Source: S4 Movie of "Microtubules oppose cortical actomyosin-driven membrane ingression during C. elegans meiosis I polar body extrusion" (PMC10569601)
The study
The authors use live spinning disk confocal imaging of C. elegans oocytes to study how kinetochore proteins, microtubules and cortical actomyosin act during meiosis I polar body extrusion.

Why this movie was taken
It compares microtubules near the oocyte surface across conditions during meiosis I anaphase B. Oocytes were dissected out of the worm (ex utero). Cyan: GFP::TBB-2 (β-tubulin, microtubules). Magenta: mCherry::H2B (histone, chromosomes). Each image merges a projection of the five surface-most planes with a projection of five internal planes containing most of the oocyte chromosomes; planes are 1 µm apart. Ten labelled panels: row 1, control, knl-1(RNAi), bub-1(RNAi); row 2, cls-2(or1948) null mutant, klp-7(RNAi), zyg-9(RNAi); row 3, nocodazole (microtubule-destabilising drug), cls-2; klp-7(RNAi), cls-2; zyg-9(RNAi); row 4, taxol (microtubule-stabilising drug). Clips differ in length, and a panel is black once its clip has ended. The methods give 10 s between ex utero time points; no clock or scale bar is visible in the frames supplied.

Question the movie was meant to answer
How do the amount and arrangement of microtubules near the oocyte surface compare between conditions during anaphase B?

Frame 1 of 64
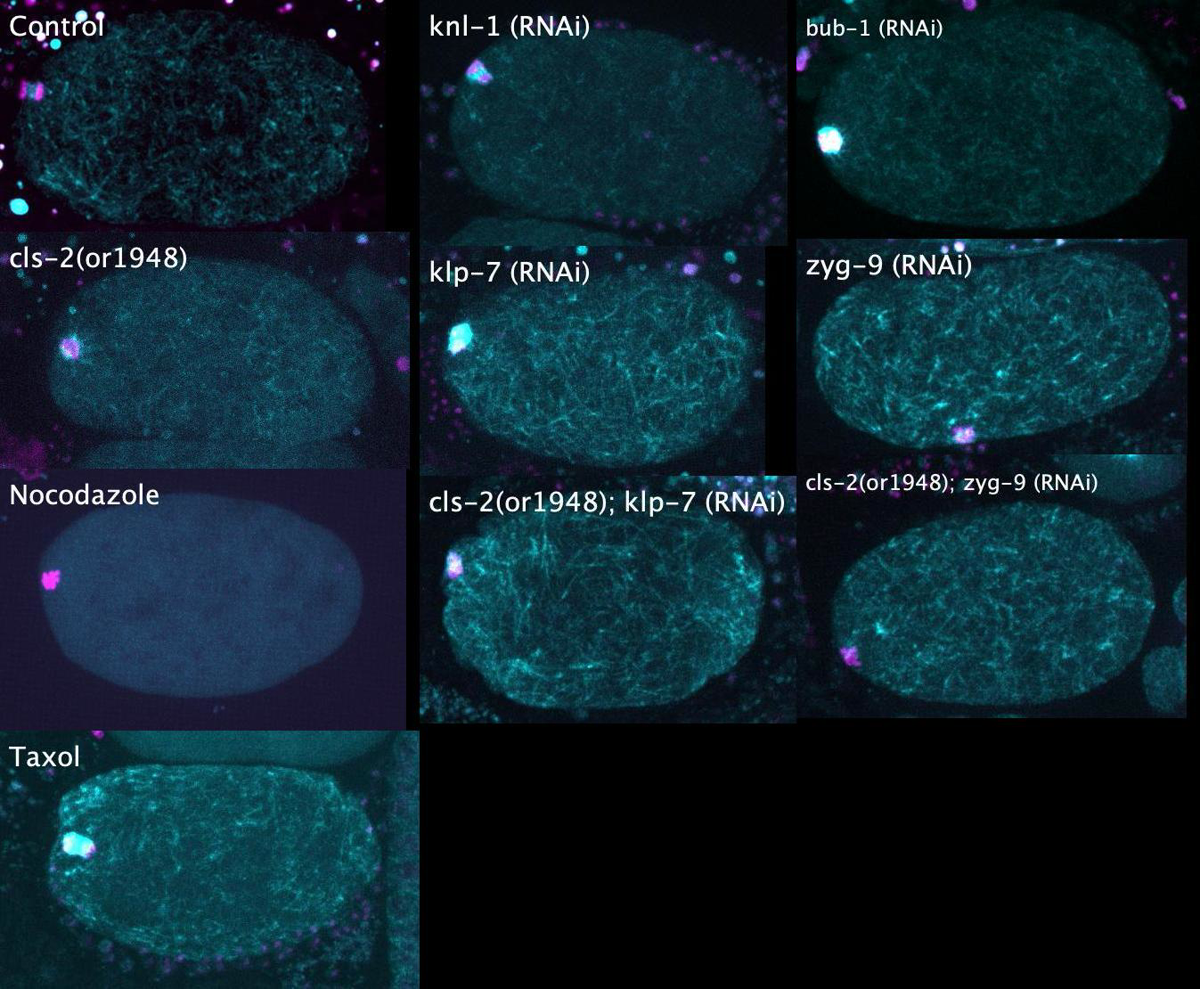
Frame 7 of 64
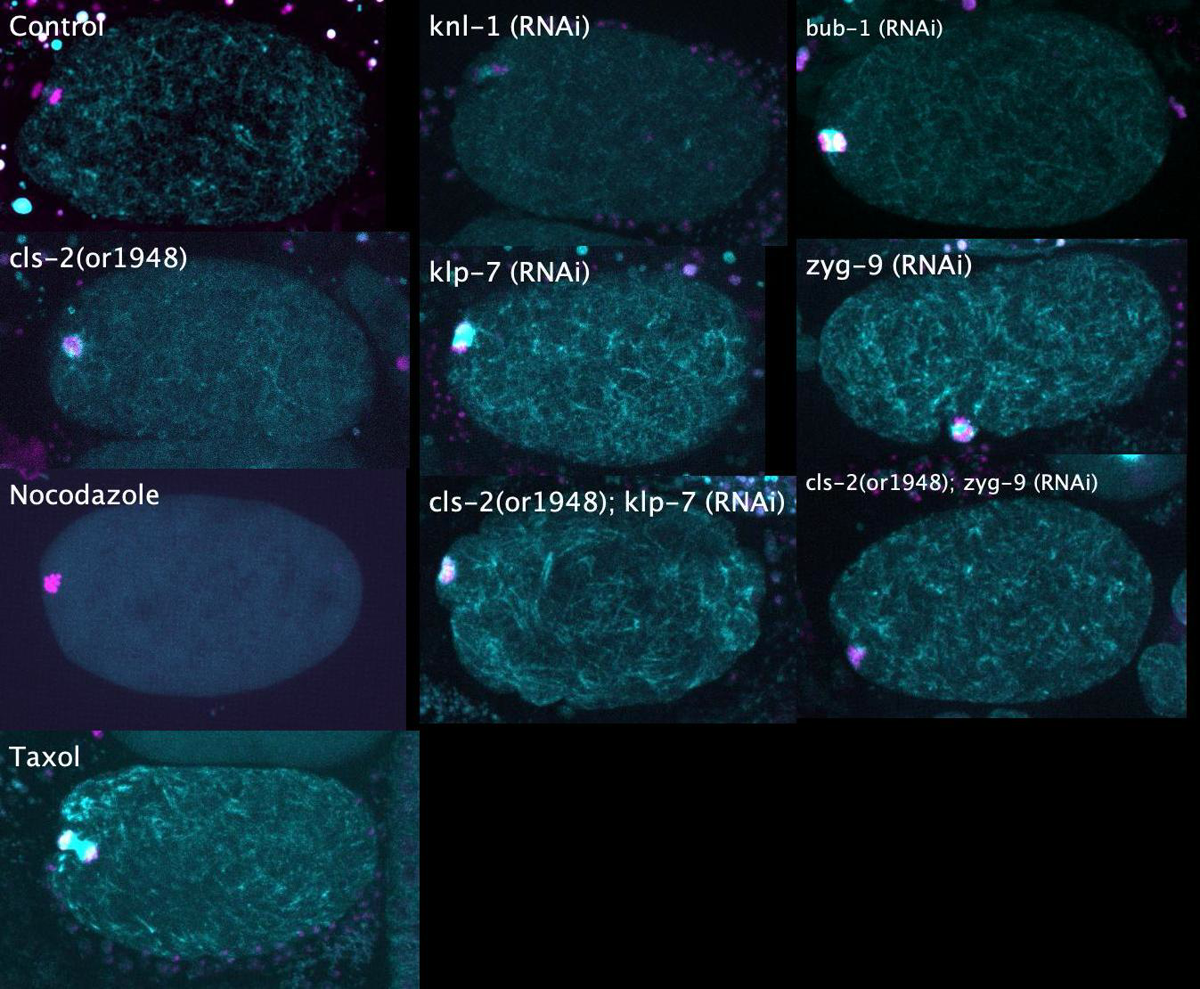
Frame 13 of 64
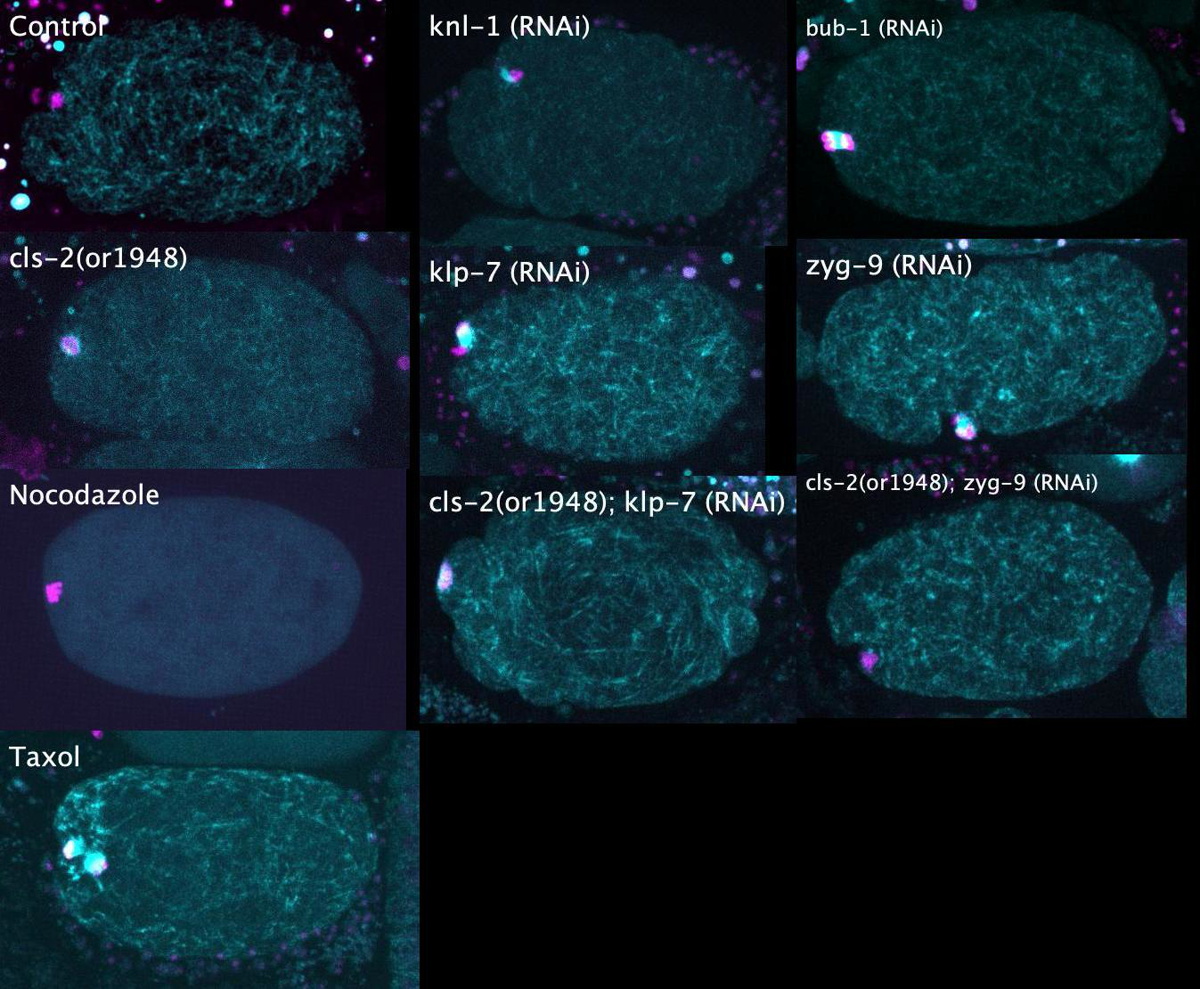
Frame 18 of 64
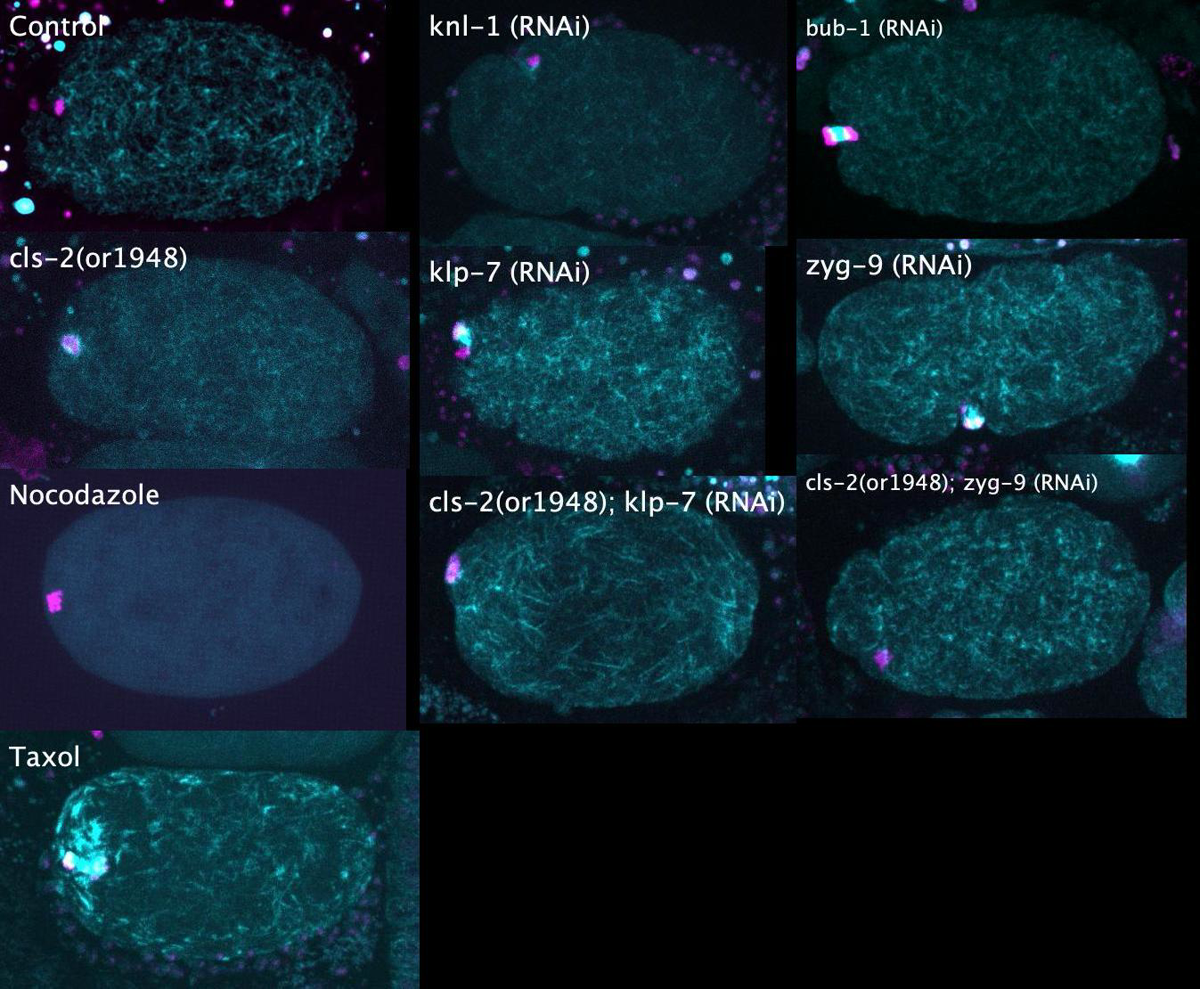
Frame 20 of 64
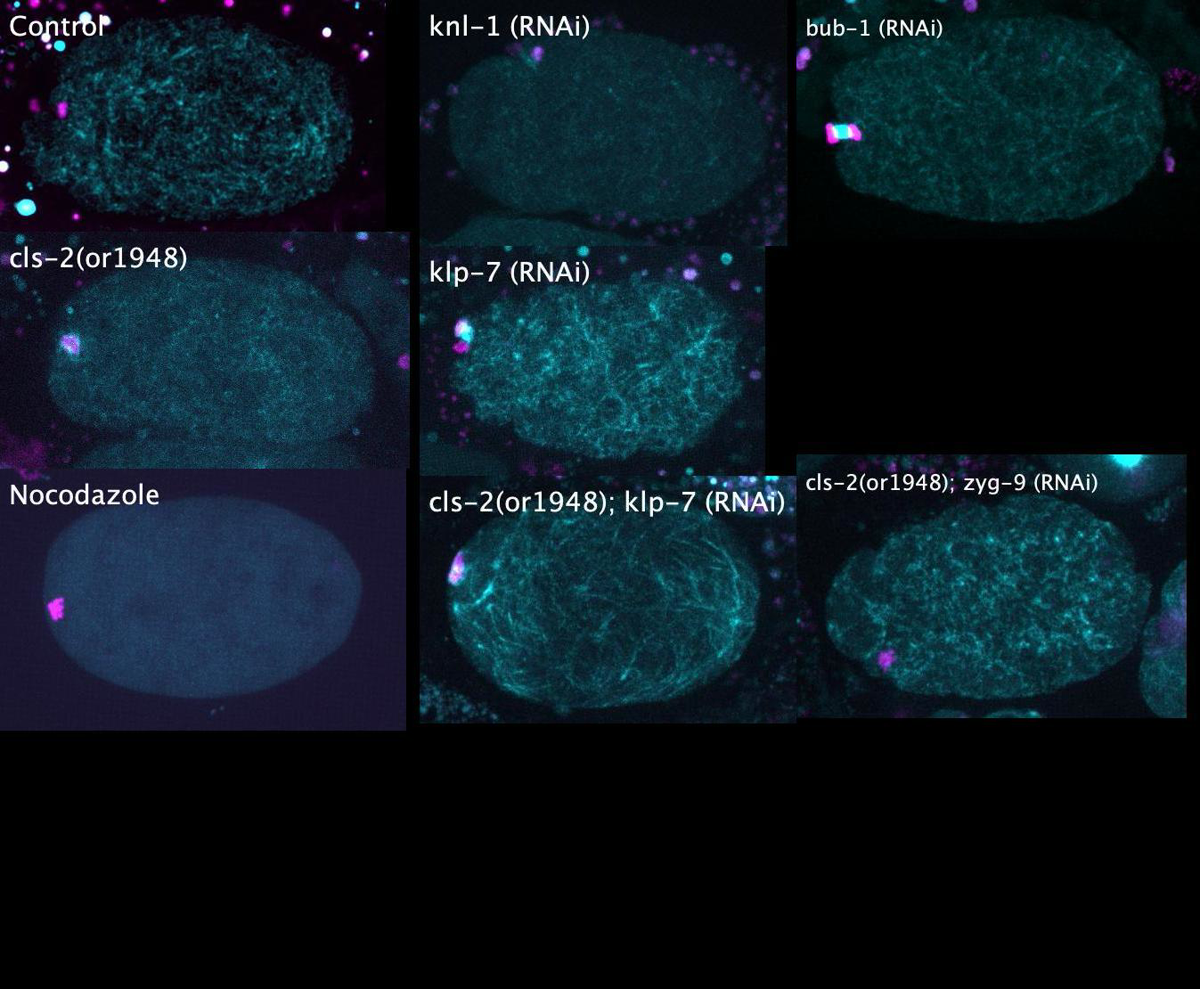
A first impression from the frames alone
Losing KLP-7 restores surface microtubules without CLS-2 but does not restore chromosome separation. Frames: the double-perturbed oocyte carries long, clear bundles throughout, while cls-2 alone shows only sparse filaments; both keep one chromosome cluster. Established: CLASP stabilises microtubules and MCAK depolymerises them. Inference: the surface network may depend on the overall polymerisation balance, whereas the central spindle needs CLS-2 itself, perhaps at overlapping microtubules. The clip lasts only about 3.5 min, so delayed separation is possible.

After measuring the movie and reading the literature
Extra surface microtubules, but chromosomes still stay together
In worm egg cells lacking CLS-2, reducing the microtubule-destroying protein KLP-7 gives a dense microtubule layer under the surface, but in none of about seven such cells that could be read did the chromosomes clearly part into two sets.

Two needed tests are missing: nothing here locates the CLS-2 requirement at the central spindle, and separation was not scored in staged single and double mutants. What follows is descriptive.

The observation holds in S4 Movie. The cls-2; klp-7 oocyte has long bright sub-cortical bundles throughout frames 1-22, while the cls-2 oocyte has faint short filaments. Ridge density normalised to panel median is 16.6 against 1.1 per 1000 px, without overlap; nocodazole gives zero and klp-7 alone 14.5. This is one oocyte per genotype; the paper's Fig 9H supplies the replication. In the same double oocyte the chromosomes remain one mass, lengthening from 24.9 to 30.5 px without splitting. The segmentation does detect two masses in bub-1(RNAi) and klp-7(RNAi).

Across other displays, clear separation occurs in 0 of about 7 double oocytes, with Fig 9D an ambiguous eighth. klp-7(RNAi) alone shows sustained separation in 4 of about 7; one more splits and rejoins, and two do not split. Oocytes may recur between S7, S8 and Fig 12, so I counted those once.

Some evidence goes against a clean story. One cls-2 oocyte forms two masses by 180 s (Fig 12B and S12B row 2), with bright myosin between them, so neither 'cls-2 never separates' nor 'two masses means spindle-driven separation' is safe. With about 1 of 6-7 cls-2 oocytes separating, the double is not distinguishable from cls-2, which supports non-rescue only weakly. klp-7 loss itself often fails, so the double's failure may be additive: polar bodies form in 36% of cls-2, 27% of klp-7 and 0 of 10 double oocytes (S4B).

The clip is shorter than ideal, but 210 s nearly matches the double's mean anaphase B of 3.9 min, and S12D follows four doubles to 200-280 s without two clear sets.

The interpretation is partly supported. Dependence of surface polymer on opposing regulators is the paper's own result, though the network exceeds control and is arranged differently, so it is not restored to normal. A special central-spindle requirement fits earlier work (PMC5684144) but is untested here, because cls-2 spindles never become bipolar in the first place.

Novelty is small. The paper states that polar body extrusion is not rescued and starts from two spatially distinct CLS-2 functions. What I did not find stated is a count of chromosome separation in the double; the contrast with klp-7 alone is suggestive, from few and possibly selected oocytes.

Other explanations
1. Early spindle-assembly failure rather than a central-spindle requirement: 55% as proximate cause. For: cls-2 spindles never bipolar, klp-7 spindles abnormal. Against: 4 of about 7 klp-7 oocytes still separate. Not decidable here.
2. klp-7 loss adds its own defect to the double: 45% contributory. For: klp-7 alone fails in 2-3 of about 7; polar bodies 36% cls-2, 27% klp-7, 0% double. Against: most klp-7 oocytes separate.
3. Chance with small numbers: 20%. Double 0 of about 7 vs cls-2 1 of about 6-7 is no difference; vs klp-7 4 of about 7 is only suggestive.
4. Clip ends before late separation: 10%. For: S4 mass still lengthens. Against: mean anaphase B 3.9 min; S12D to 200-280 s ends in scattered single groups.
5. Separation hidden along the viewing axis: 10%. Against: rotated Fig 12D, S12D, S8.
6. Display scaling between panels: 5% for double vs cls-2. It does rule out using the control panel.
7. Furrow pushing or cutting a mass could explain two masses in cls-2 Fig 12B and some klp-7 oocytes: 25%. For: bright myosin lies between the masses. Two masses are therefore not proof of spindle-driven separation.

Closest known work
PMC10569601 (source, opened): same double mutants, surface increase quantified, polar body not rescued. Left over: an explicit separation count in the double.
PMC5684144 (opened, passages), nearest independent paper: CLS-2-dependent central-spindle microtubules are essential for meiotic chromosome separation. Left over: combining this with KLP-7 loss; no KLP-7 passage was returned.
PMC7571700 (opened, passages): cls-2 null; had detected no significant cortical microtubule change; cites klp-7 and zyg-9 as cortical microtubule regulators.
PMC10005782 (opened, passages): CLS-2 mutants that fail normal spindle assembly but largely support segregation, so the functions can be separated; KLP-7 found only as loading control or citation.
Gigant 2017 and Connolly 2015 on KLP-7 in oocytes: seen as citations only, not opened; they may already score separation after KLP-7 loss.

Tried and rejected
Control-panel surface comparison rejected (different black level). First klp-7 chromosome crop tracked debris and the first cls-2 crop clipped the cluster; both redone. Late S3 klp-7 and S7 double tracks leave their boxes and are not used. zyg-9 not used as a comparator: S4 oocyte splits, S3 oocyte stays single in sampled frames to 37. My earlier draft treated klp-7 loss as reliably permitting separation and cls-2 as never doing so; S12 and Fig 12 contradict both, so claims and probabilities were lowered.

